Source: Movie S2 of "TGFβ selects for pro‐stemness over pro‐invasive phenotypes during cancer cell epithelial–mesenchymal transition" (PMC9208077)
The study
The authors made a fluorescent reporter line from Py2T mouse breast cancer cells to follow changes between epithelial and mesenchymal states, and use it to test what the growth factor TGFβ does in flat (2D) culture, in floating spheres (3D) and in animals.

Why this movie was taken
It is part of the basic description of the reporter line. Cells carry tdTomato (RFP, red) driven by the mouse E-cadherin promoter, so red reports activity of that promoter, used as a marker of the epithelial state; RFP is expressed throughout the cell. Cells were treated with 5 ng/ml TGFβ1 for 7 days, then grown without TGFβ1 in 2D on a glass-bottom dish and filmed. It is not stated how soon after TGFβ1 removal filming began. Single panel: red fluorescence over a grey transmitted-light image, Nikon Ti2 microscope, one image every 30 min for about 62 h. The printed clock is acquisition time. No scale bar is visible.

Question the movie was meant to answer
After TGFβ1 is removed, do the cells' red signal, shape and arrangement change, and if so how and when?

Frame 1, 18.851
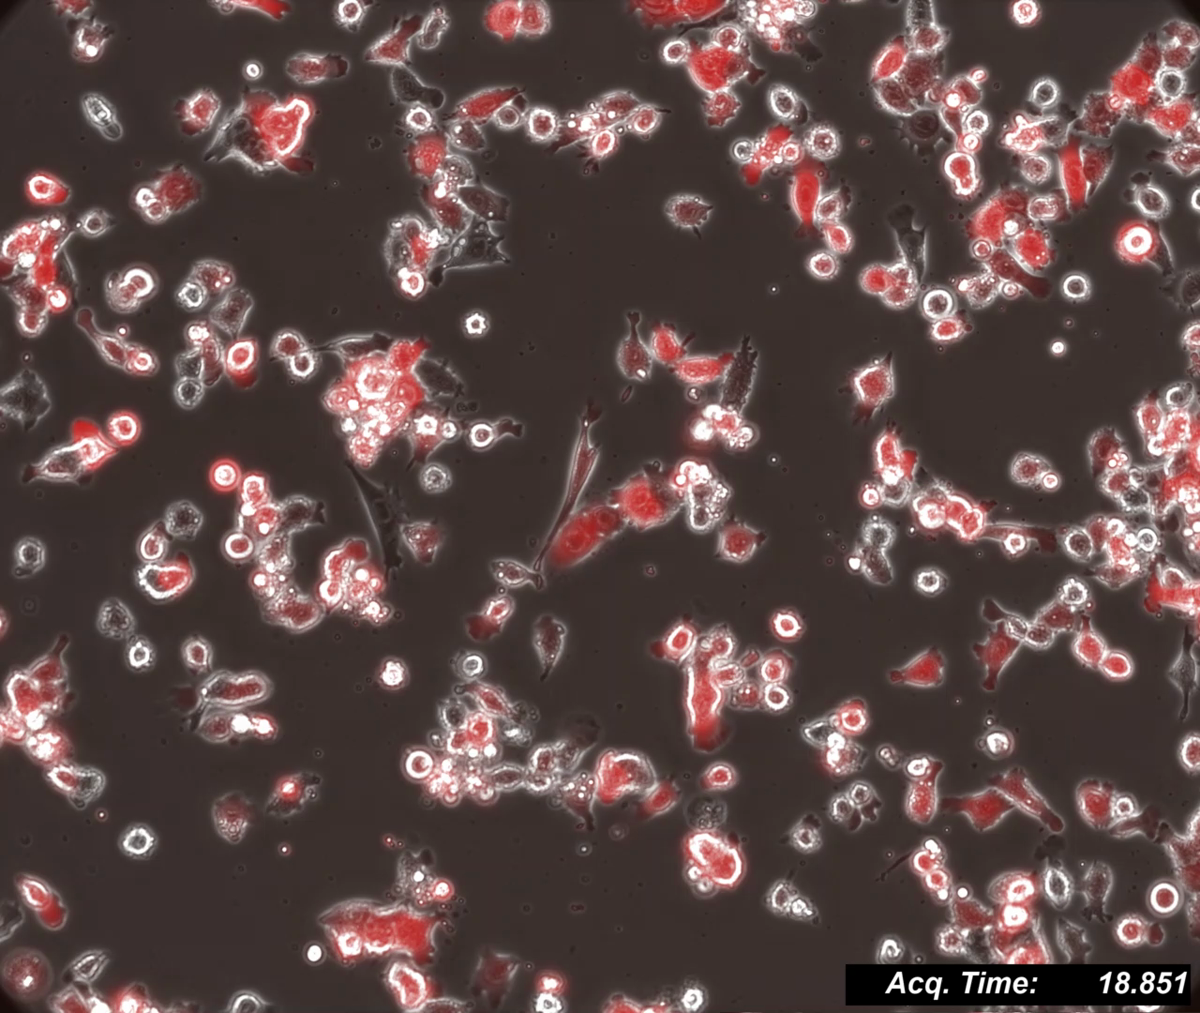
These Py2T breast cancer cells can move between two states. As epithelial cells, they hold neighbours through E-cadherin junctions linked to cortical actin and spread as cohesive sheets. In other work, sustained TGFβ signals through SMADs to induce repressors such as Snail and Zeb, which silence the E-cadherin promoter, while actin reorganises into stress fibres and cells elongate and separate. After 30 days in TGFβ, Py2T cells needed about 18 days without it to revert, regaining E-cadherin gradually, and full conversion took up to ten days (PMC3492491). Seven days of treatment may therefore leave a mixed population. tdTomato reports promoter activity rather than E-cadherin at junctions; it must be made and matured before it shows and is generally long-lived, so it should lag behind the promoter.

The population starts out mixed and sparse. Many cells are round and refractile, alone or in loose clumps. They may be recently replated, dividing or dying, but sparse Py2T cells also leave sheets and crawl as rounded, amoeboid single cells (PMC3492491). Others have attached and spread, including long, spindle-shaped cells with thin processes and little tdTomato, as expected of a mesenchymal state. Yet many cells already carry clear tdTomato, some of them elongated, so shape and reporter do not match cell by cell. That signal could be protein left from before treatment, incomplete repression, or early promoter recovery; one frame cannot separate these. Rounding also concentrates cytoplasmic signal, so flat, spread cells will be the fairer comparison. No continuous epithelial sheet exists yet.

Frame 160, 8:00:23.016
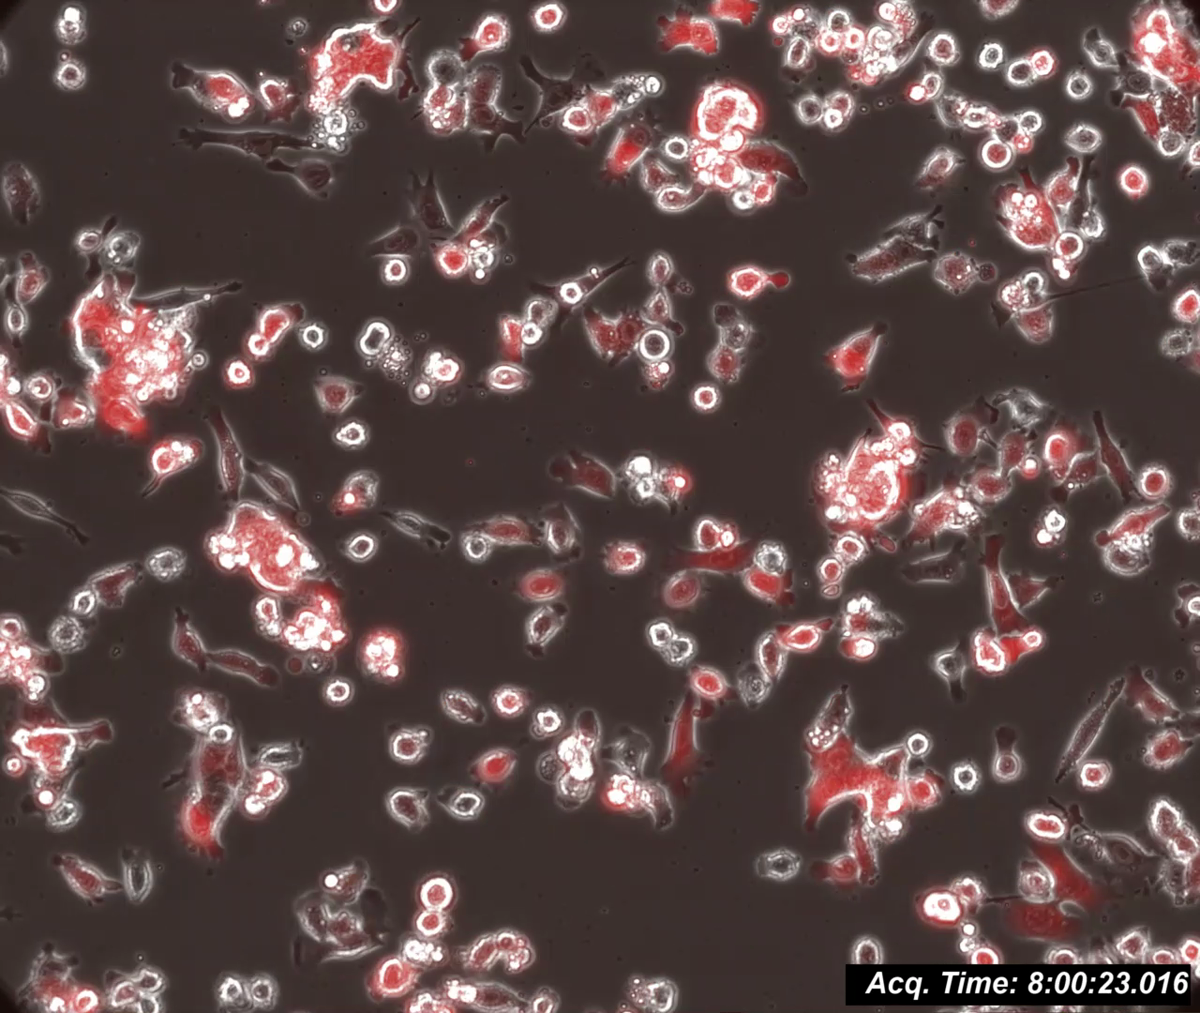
The population is rearranging faster than it is changing state, and its tdTomato is falling, not rising. Over eight hours, cells move, stretch, retract and exchange neighbours, but no continuous epithelial sheet forms. Flat tdTomato-positive cells cover about a fifth less area than at the start and are about 15% dimmer. New synthesis is therefore probably not keeping pace with reporter loss and dilution by division, as expected if the promoter is still largely repressed; bleaching, or labelled cells gathering into clusters, could add to the fall. Long, weakly labelled spindle cells are still present, so mesenchymal shape and motility outlast TGFβ1 removal at least this far, perhaps because repressors such as Zeb persist or because sparse cells have few partners for stable junctions.

The tdTomato-rich cells more often sit in clusters. One large cluster appears to round up into a compact ball, then shift and join flatter, bright neighbours, which suggests cell–cell adhesion and shared contractility. E-cadherin may contribute, but the reporter cannot show junctions, and piled-up, rounded cells exaggerate the signal.

Many cells remain round and refractile, so recent replating alone now explains them less well; amoeboid motility, division or death may contribute.

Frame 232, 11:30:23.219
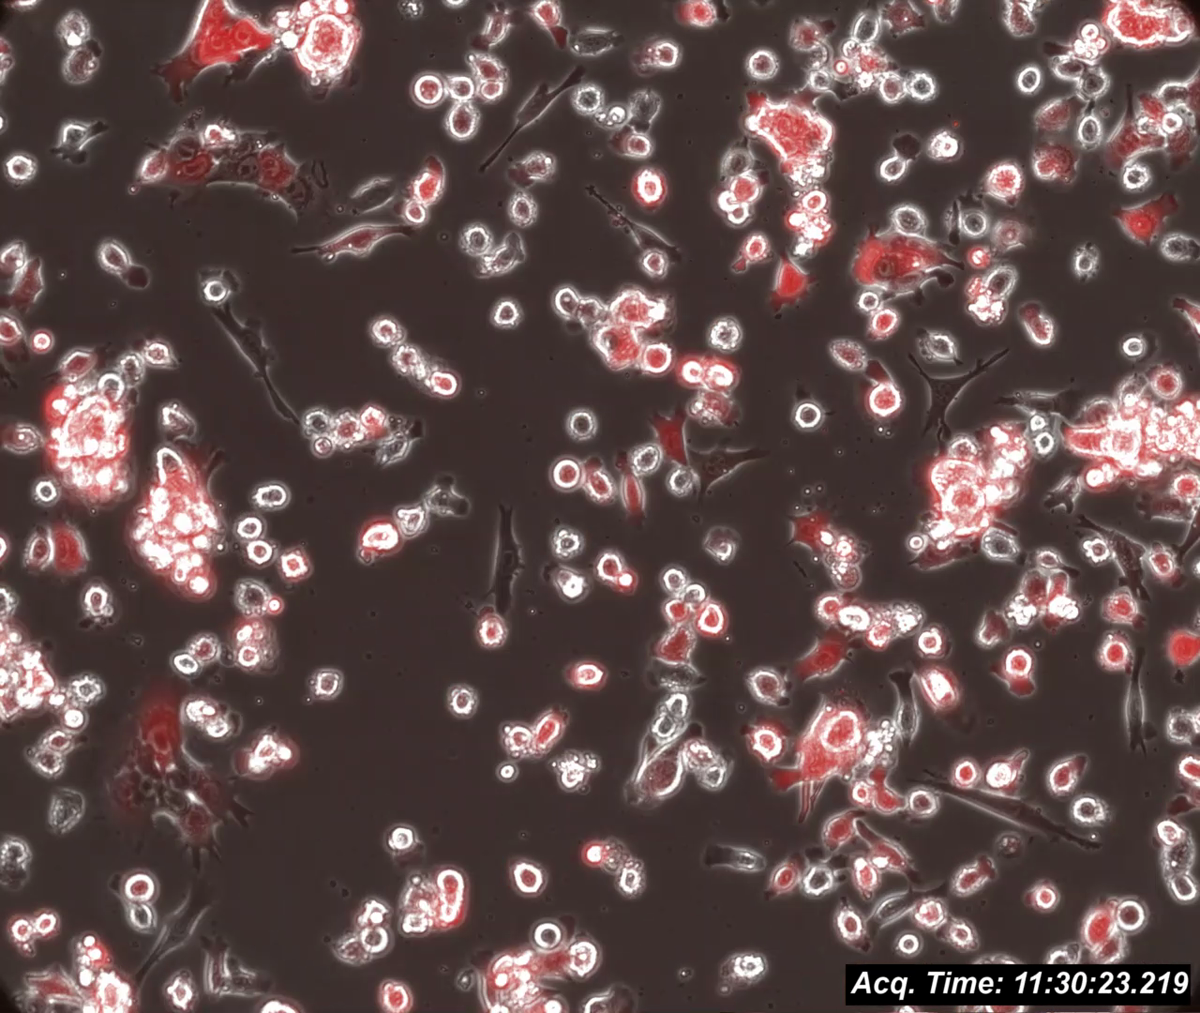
The population is still sorting into two behaviours rather than converting as a whole. The large tdTomato-rich clusters hold together and move as units for three and a half hours, while single cells around them change place so much between half-hourly images that most cannot be followed. On the right, one cluster contracts, elongates and shifts toward another at the field's edge, though the two have not clearly fused. A lower cluster goes from flat to compact and partly spreads again, so compaction is reversible. Cell–cell adhesion coupled to actomyosin tension would explain this, with E-cadherin a likely contributor.

Slender and star-shaped cells with almost no tdTomato persist, some close to bright clusters without visibly joining them. They probably still repress the promoter and adhere weakly. A few flat groups carry dim tdTomato; their thinness lowers the signal, so dimness alone does not mean weak promoter activity. Neither a general tdTomato rise nor a continuous sheet has appeared, and the many round cells remain unexplained.

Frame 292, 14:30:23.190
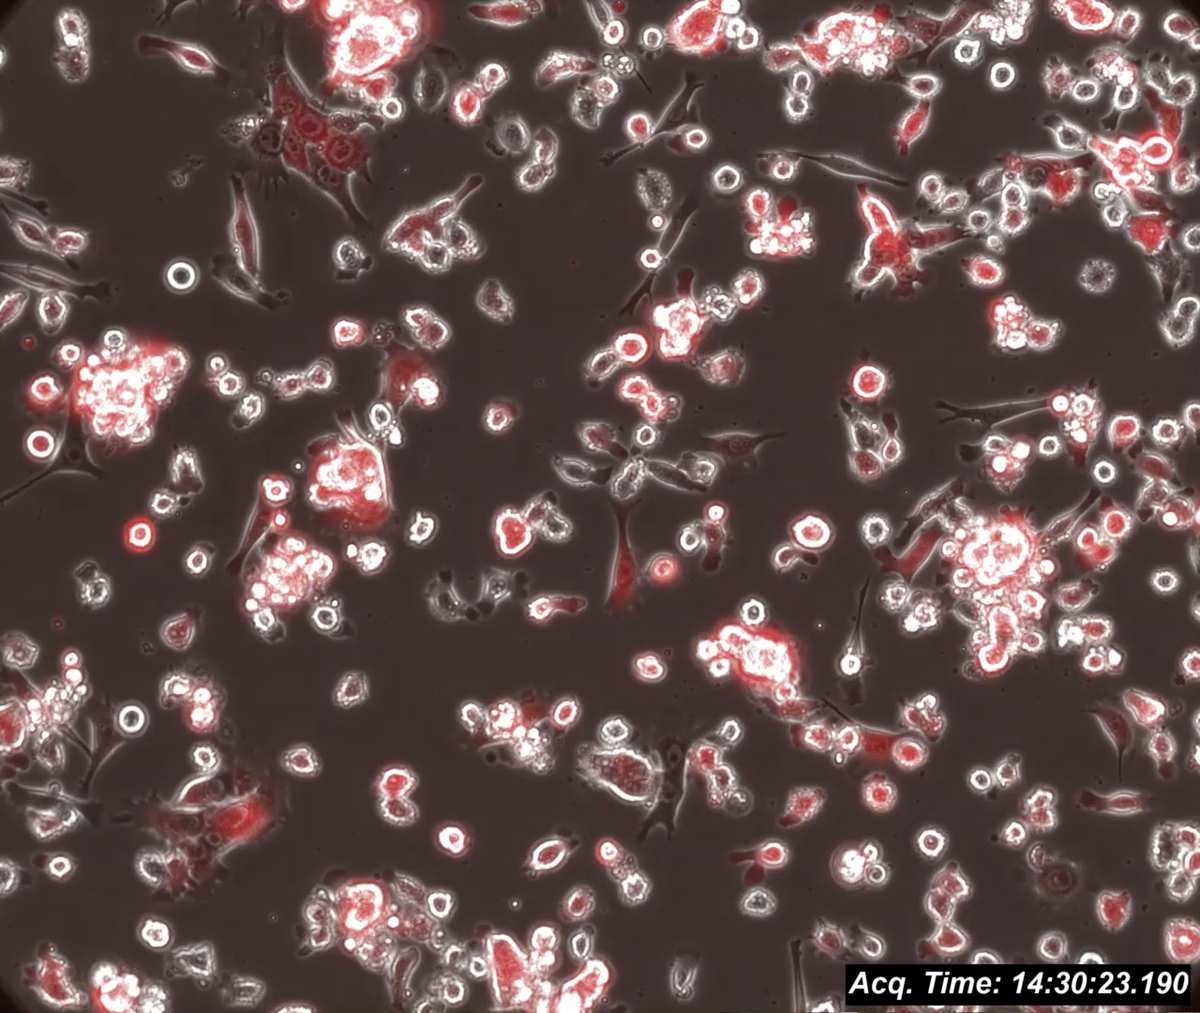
The tdTomato-rich cells still adhere in clusters, but these bonds keep being remade. On the left, one cluster stretches and has separated by 14:30 into a smoother, spread mass and a knobbly group of small rounded bodies, so my earlier picture of clusters moving as units was too simple. On the right, the two neighbouring clusters draw apart instead of fusing. The remaining one repeatedly changes outline and carries a rim of rounded bodies, perhaps loosely attached cells or blebs from dying ones.

Compaction again alters brightness within half an hour, too fast for new tdTomato to be made and mature, so geometry is the likelier cause. Flat cells are more informative: a thin multicellular group near the upper left clearly carries tdTomato and could be an early epithelial patch. Yet some elongated cells are also tdTomato-positive, while unlabelled spindles persist. Promoter activity and shape remain uncoupled, with no clear population-wide reversion.

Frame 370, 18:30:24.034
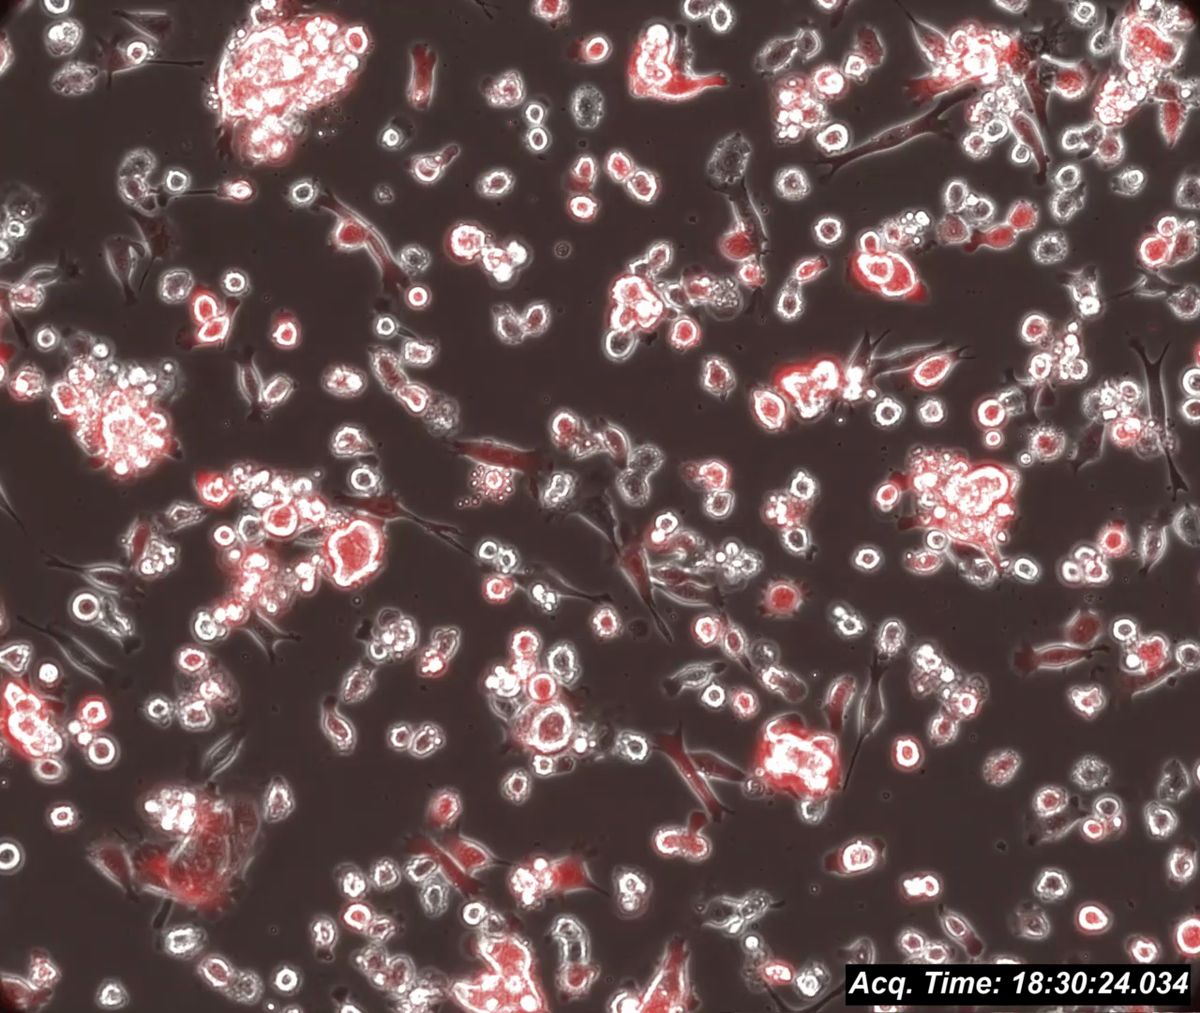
The tdTomato-rich cells keep adhering while their groups change form, still without population-wide reversion. On the left, the two masses I described as separated rejoin within half an hour, stay together for about three hours, then loosen by 18:30 into an irregular chain of rounded cells around a smoother mass. Contacts that last hours and then loosen this quickly suggest immature junctions under actomyosin tension, though the reporter cannot show them.

The upper-left flat patch I called a possible early epithelial patch did not last: it disappears from beside the neighbouring cluster by 15:30, and that cluster is larger and compact by 18:30. Its cells were probably pulled in, but may have dispersed. The flat, tdTomato-positive group at the lower left persists, elongating around 17:00 to 17:30 and broadening again, so it is now the better candidate for cohesive, spread cells.

Flat tdTomato-positive cells now cover little more than half the area they did at the start of filming and are about a fifth dimmer, so reporter loss, dilution or clustering still outweighs any new synthesis in the open population. Weakly labelled spindles and many round cells remain, so the mesenchymal shape still outlasts TGFβ1 removal in part of the population.

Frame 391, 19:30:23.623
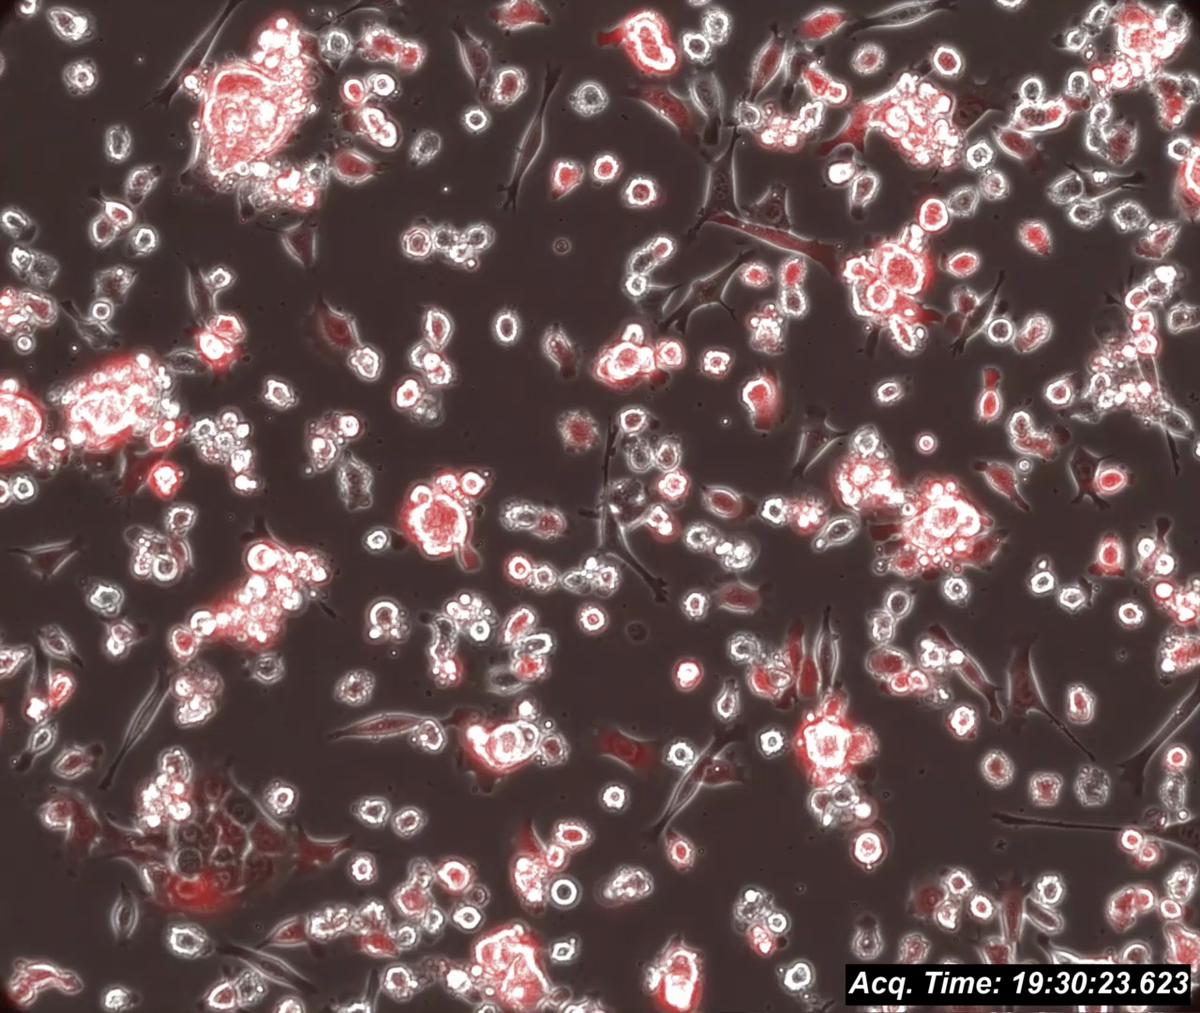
The flat, tdTomato-positive group at the lower left is now the clearest epithelial-like patch in the field. It changes from a ragged clump to a smooth-edged, rounded patch by 19:00, then spreads by 19:30 into a thin island with closely packed cell outlines and pointed extensions on both sides. Neighbours that stay together while the island spreads probably adhere well enough to resist the pull of protruding edge cells. Its tdTomato looks dimmer except along the lower margin, most likely because thinner cells hold less signal per area, not because the promoter shut down within an hour.

Elsewhere, contacts still turn over. The smoother mass on the left pulls away from its knobbly chain, while two bright clusters at the upper right draw together by 19:00 and are probably one by 19:30. A tdTomato-positive elongated cell now reaches that cluster, so reporter and shape remain uncoupled. Weakly labelled spindles and round cells persist, so epithelial-like organisation is local, not population-wide.

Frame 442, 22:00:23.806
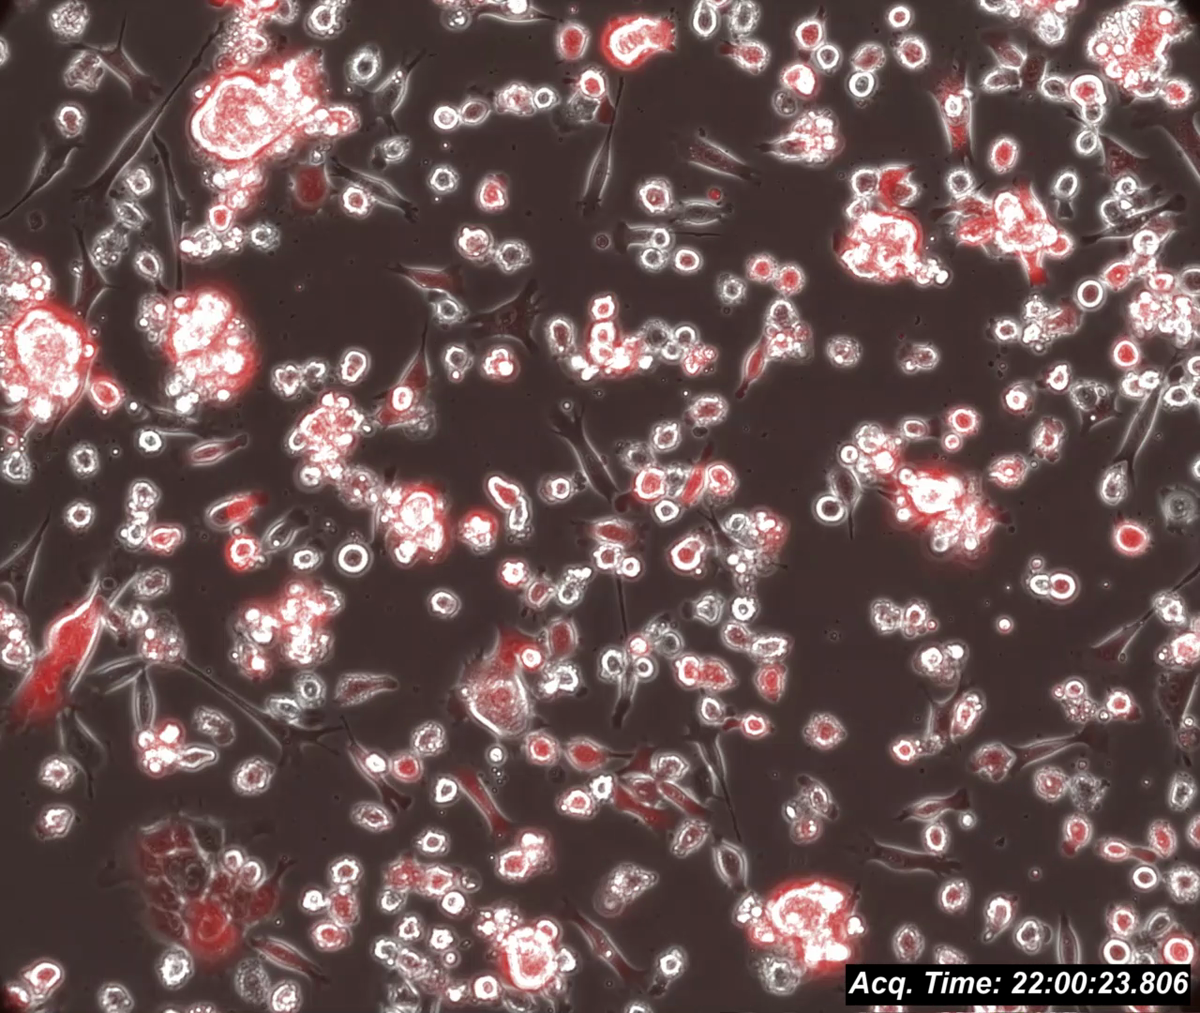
Some tdTomato-rich clusters are now spreading on the glass, so cohesion with flattening is no longer confined to one patch. A bright mass at the left edge is compact at 20:30, then flattens and elongates into a smooth-sided body by 22:00 yet keeps strong tdTomato. Rounding alone cannot explain that signal: these cells probably hold abundant reporter, whether newly made or retained. A compact group left of centre also flattens from 21:00, but looks dimmer, as thinning would predict. Spreading suggests that cell–substrate adhesion is gaining on the contractility that rounds clusters up.

The lower-left island keeps its closely packed outlines but draws in its pointed sides by 22:00. It is a lasting patch, not a steadily expanding sheet.

Other clusters still remodel: the two touching masses on the left separate by 21:30 and round up, while two lower clusters draw together and are probably one by 20:30. Weakly labelled spindles and round cells persist, so any reversion remains local.

